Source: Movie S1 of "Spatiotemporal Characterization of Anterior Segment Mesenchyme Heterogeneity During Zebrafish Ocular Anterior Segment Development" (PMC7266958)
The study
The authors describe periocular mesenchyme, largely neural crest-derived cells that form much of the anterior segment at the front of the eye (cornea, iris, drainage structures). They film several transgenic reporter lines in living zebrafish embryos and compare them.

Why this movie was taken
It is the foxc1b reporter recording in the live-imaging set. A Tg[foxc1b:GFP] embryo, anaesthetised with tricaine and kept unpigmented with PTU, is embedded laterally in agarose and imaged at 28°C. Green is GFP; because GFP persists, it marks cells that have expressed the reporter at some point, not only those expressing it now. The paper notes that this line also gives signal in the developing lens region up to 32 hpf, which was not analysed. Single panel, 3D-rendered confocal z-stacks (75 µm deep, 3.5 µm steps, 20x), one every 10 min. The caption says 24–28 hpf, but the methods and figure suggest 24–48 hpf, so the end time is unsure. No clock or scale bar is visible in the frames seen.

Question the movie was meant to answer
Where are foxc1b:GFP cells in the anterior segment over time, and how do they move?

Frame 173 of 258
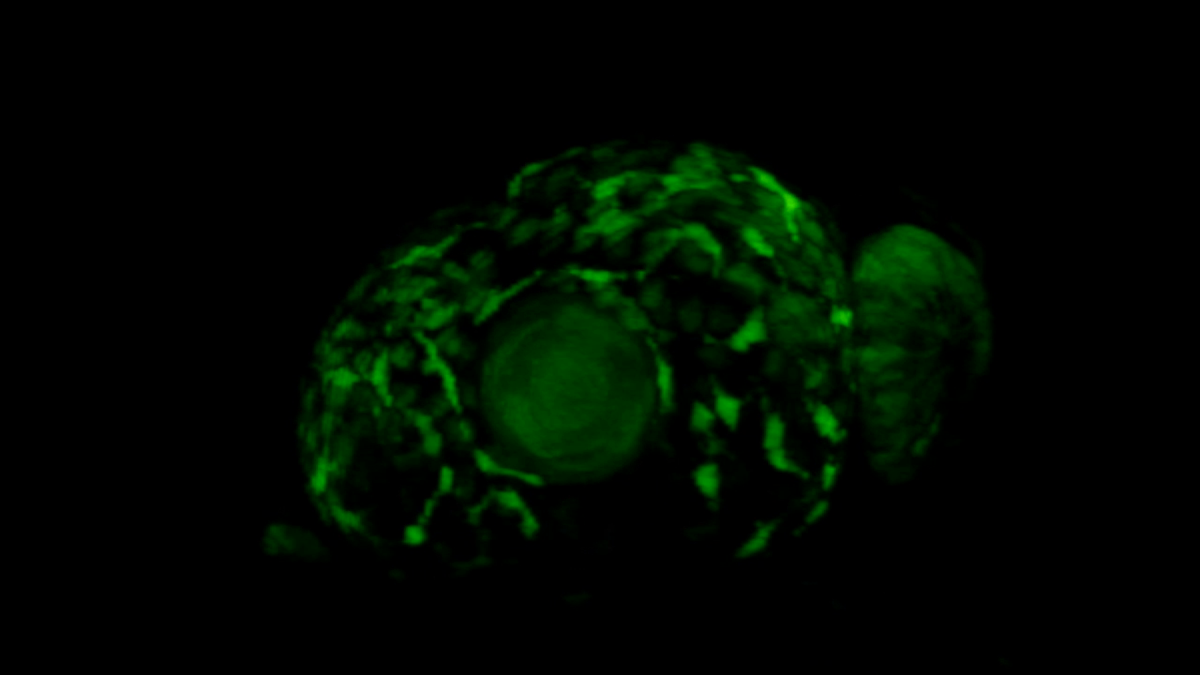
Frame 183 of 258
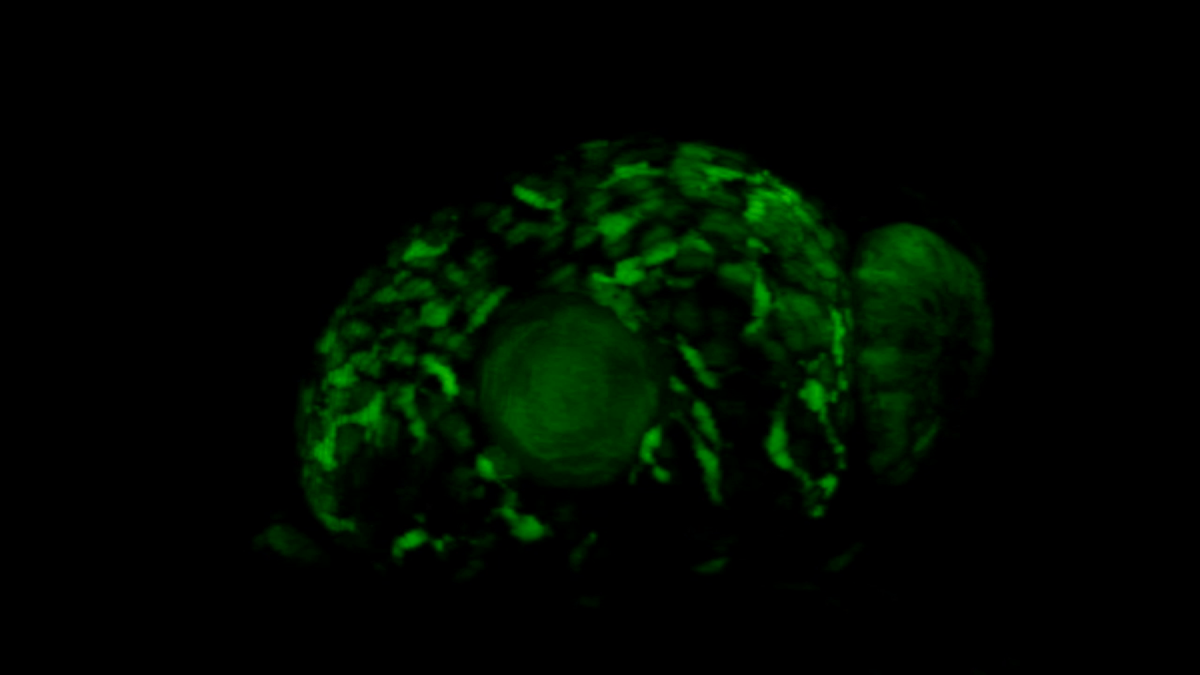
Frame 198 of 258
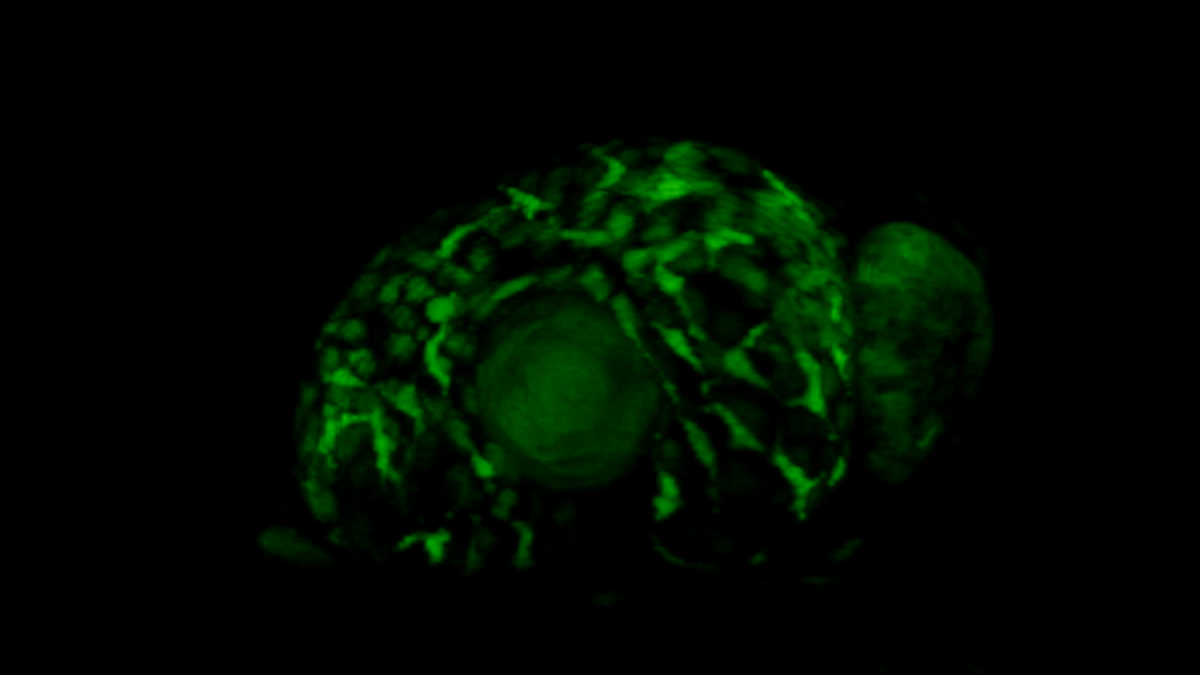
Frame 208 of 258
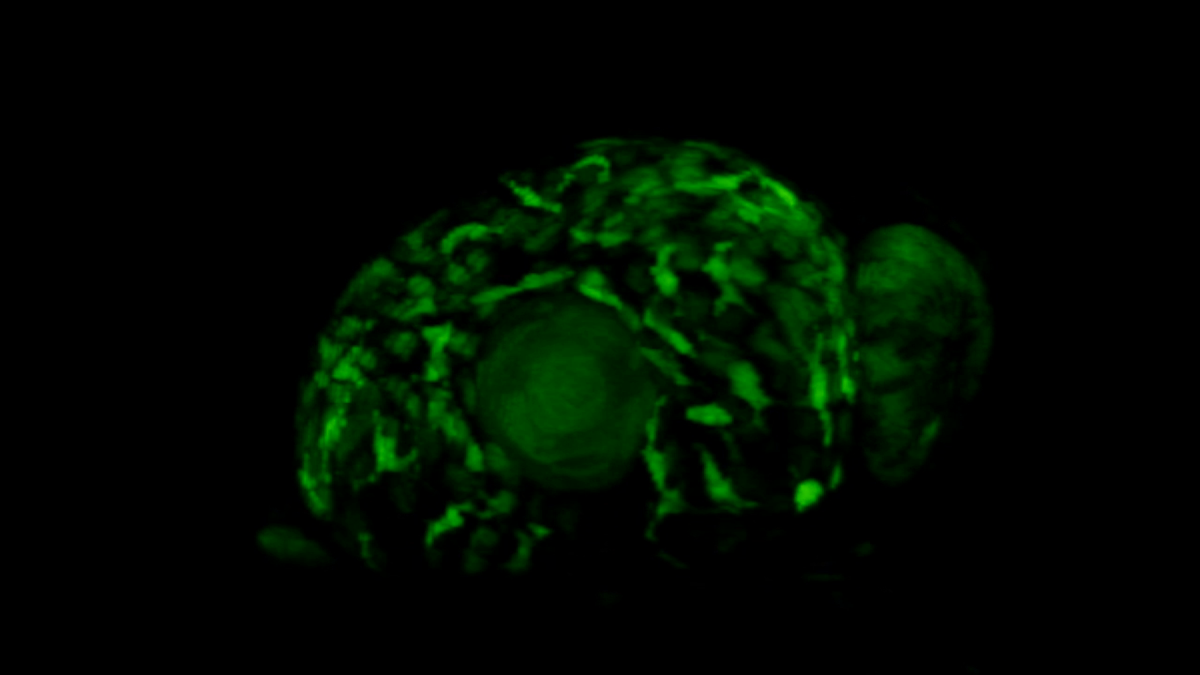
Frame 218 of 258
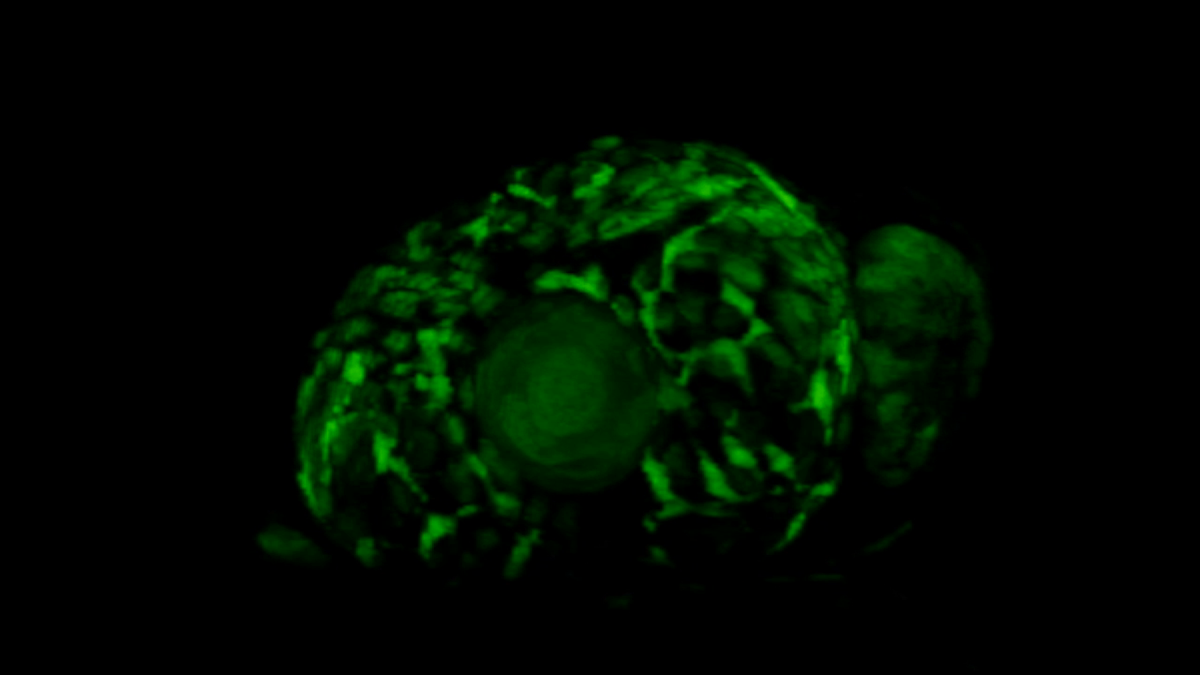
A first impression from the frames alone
Nasal rings repeatedly outline one persistent island of dim cells that bright cells do not enter. Seen: a dark patch holding a few dim, round, similar-sized profiles stays in nearly the same place from about frame 173. It appears as a row of dim rounds at 173, single rounds at 191 and 206, the ring centre at 218-221, inside the open arc at 228, a dark disc with a dim centre at 233-235, and dim rounds again at 258. Bright cells change shape and partners around its edge but are rarely seen inside it. The notes read the rings as chance contacts between crawling cells. If the centre persists while the walls turn over, the ring is set by what lies inside. Inference: the island could be a low-GFP or deeper population, a patch where retina presses against surface ectoderm and closes the crawl space, or surface epithelial cells with weak signal. A second, lower nasal island outlined by threads may appear at 243-258.

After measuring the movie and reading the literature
A nasal eye patch bright cells rarely enter
In one living zebrafish embryo, a small patch on the nasal side of the eye was nearly free of bright foxc1b reporter cells in 17 of the last 22 film images and partly crossed in the other 5, while the bright cells around it kept changing.

The claim that an inner island sets the nasal rings is not established: depth, tissue markers and repeat embryos were unavailable, and the chance test that best allows for slow cell movement did not exclude accident (p=0.13).

As the front of the zebrafish eye is colonised, bright foxc1b reporter cells crawl over the retina. The first reader proposed that changing nasal rings outline one lasting island of dim cells. What I can see is narrower. The movie holds 52 distinct images, each repeated about five times. From frame 155, a small dorsonasal core has under 10% bright pixels in 17 of 22 images, and none in 11. Averaged over frames 175-258 it is 4.9% bright, against about 30% in the surrounding ring and the rest of the nasal surface. That fails the reader's own refuting test, equal crossing of patch and neighbours.

Several measurements go the other way. Bright cells cover 11-22% of the core in 5 of 18 late images, and a bar is visible over its left side. A lower nasal void is emptier, and others exist. The core held bright cells at frames 104-150, but was also nearly empty at frames 74-99, when few cells had arrived. The ring's turnover barely exceeds that of other nasal tissue. The site was picked after viewing, in one embryo.

Dim rounds are visible inside, one to three at most times, but they rearrange, and were judged by eye. Whether they lie above, among or below the bright cells is unknown.

Figures give mixed support. The 24:00 panel has a dark nasal area beneath a bright arch. One fixed 48 hpf foxc1b eye shows sparse nasal compartments with dim rounds, and also a hole elsewhere; the other fixed 48 hpf eye viewed shows no clear pocket. The text describes stochastic migration and homogeneous distribution. Three other reporter movies gave no definite match.

The nearest work opened is the source paper itself. A later study of the same line found corneal epithelial clusters among GFP-positive cells at 48 hpf (PMC10079958), making surface epithelium a reasonable guess for the dim rounds. A dorsonasal ephrin, efna3b (PMC7323998), is a possible cue. Both links are inference.

My reading: a local, temporary pocket that bright cells mostly skirt in this embryo is slightly more likely than a chance gap. What remains new is the measured pocket; its cause is open. Occupancy maps over the 12 filmed foxc1b embryos, with depth and an ectoderm marker, would decide.

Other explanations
1. Chance gap in a slowly moving network (about 40%). For: block-of-6 surrogate p=0.13; other equal or emptier voids; post-hoc site; crossed in 5 of 18 images. Against: core clears again at the same place after the crossing; single-image and 3-image surrogates reject it (p<0.01), but these ignore slow persistence.
2. Render or depth effect (about 10%). For: only a 3D rendering with clipped black is available. Against: the same pixels are bright at 104-150 and partly at 195-215.
3. Vessel-related borders (about 5%). A dark furrow and bright spoke run past the pocket at 220-258; superficial vessels form at these ages (PMC4406013, abstract only). Could explain a border, not the round pocket. Untested.
4. Rings set only by contacts between crawling cells (the first reader's alternative). This overlaps with rival 1 and is not excluded: wall turnover around the patch (0.21) is close to that elsewhere (0.18).
5. Repeated frames inflate persistence: true fivefold holding, but 22 distinct images remain from frame 155.

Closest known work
Nearest opened: PMC7266958 (source, passages). Same embryo film; the pictures contain the gap, the text instead says stochastic and homogeneous. Left as new: a measured low-occupancy pocket in one embryo.
PMC10079958 (opened at passages): same line; corneal epithelium clusters among GFP-positive cells at 48 hpf. Gives a candidate identity for dim rounds; no such pocket in passages read.
PMC7323998 (opened at passages): two neural crest waves guided by Pax6; efna3b in the dorsonasal optic cup at 28 hpf. A possible local cue; no pocket in passages read.
PMC4406013, PMC5405983, PMC7785809: search abstracts only, not opened; eye vessels and a review of ocular neural crest.

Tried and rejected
- First eye mask excluded dim areas and so the patch itself (ranks discarded); a check returned nothing; redone with a convex hull.
- Lens circle fitting failed (unstable centres); drift judged from the olfactory placode instead.
- Occupancy maps in foxd3, sox10 and lmx1b.1: foxd3 drifts over 30 px, sox10 17 px and dims ventrally, lmx1b.1 labels few cells. Pitx2 labels mainly the temporal side. No usable control.
- Identity of dim rounds by tracking was not achieved.
- The claim that the island is permanent, single and unentered was dropped.

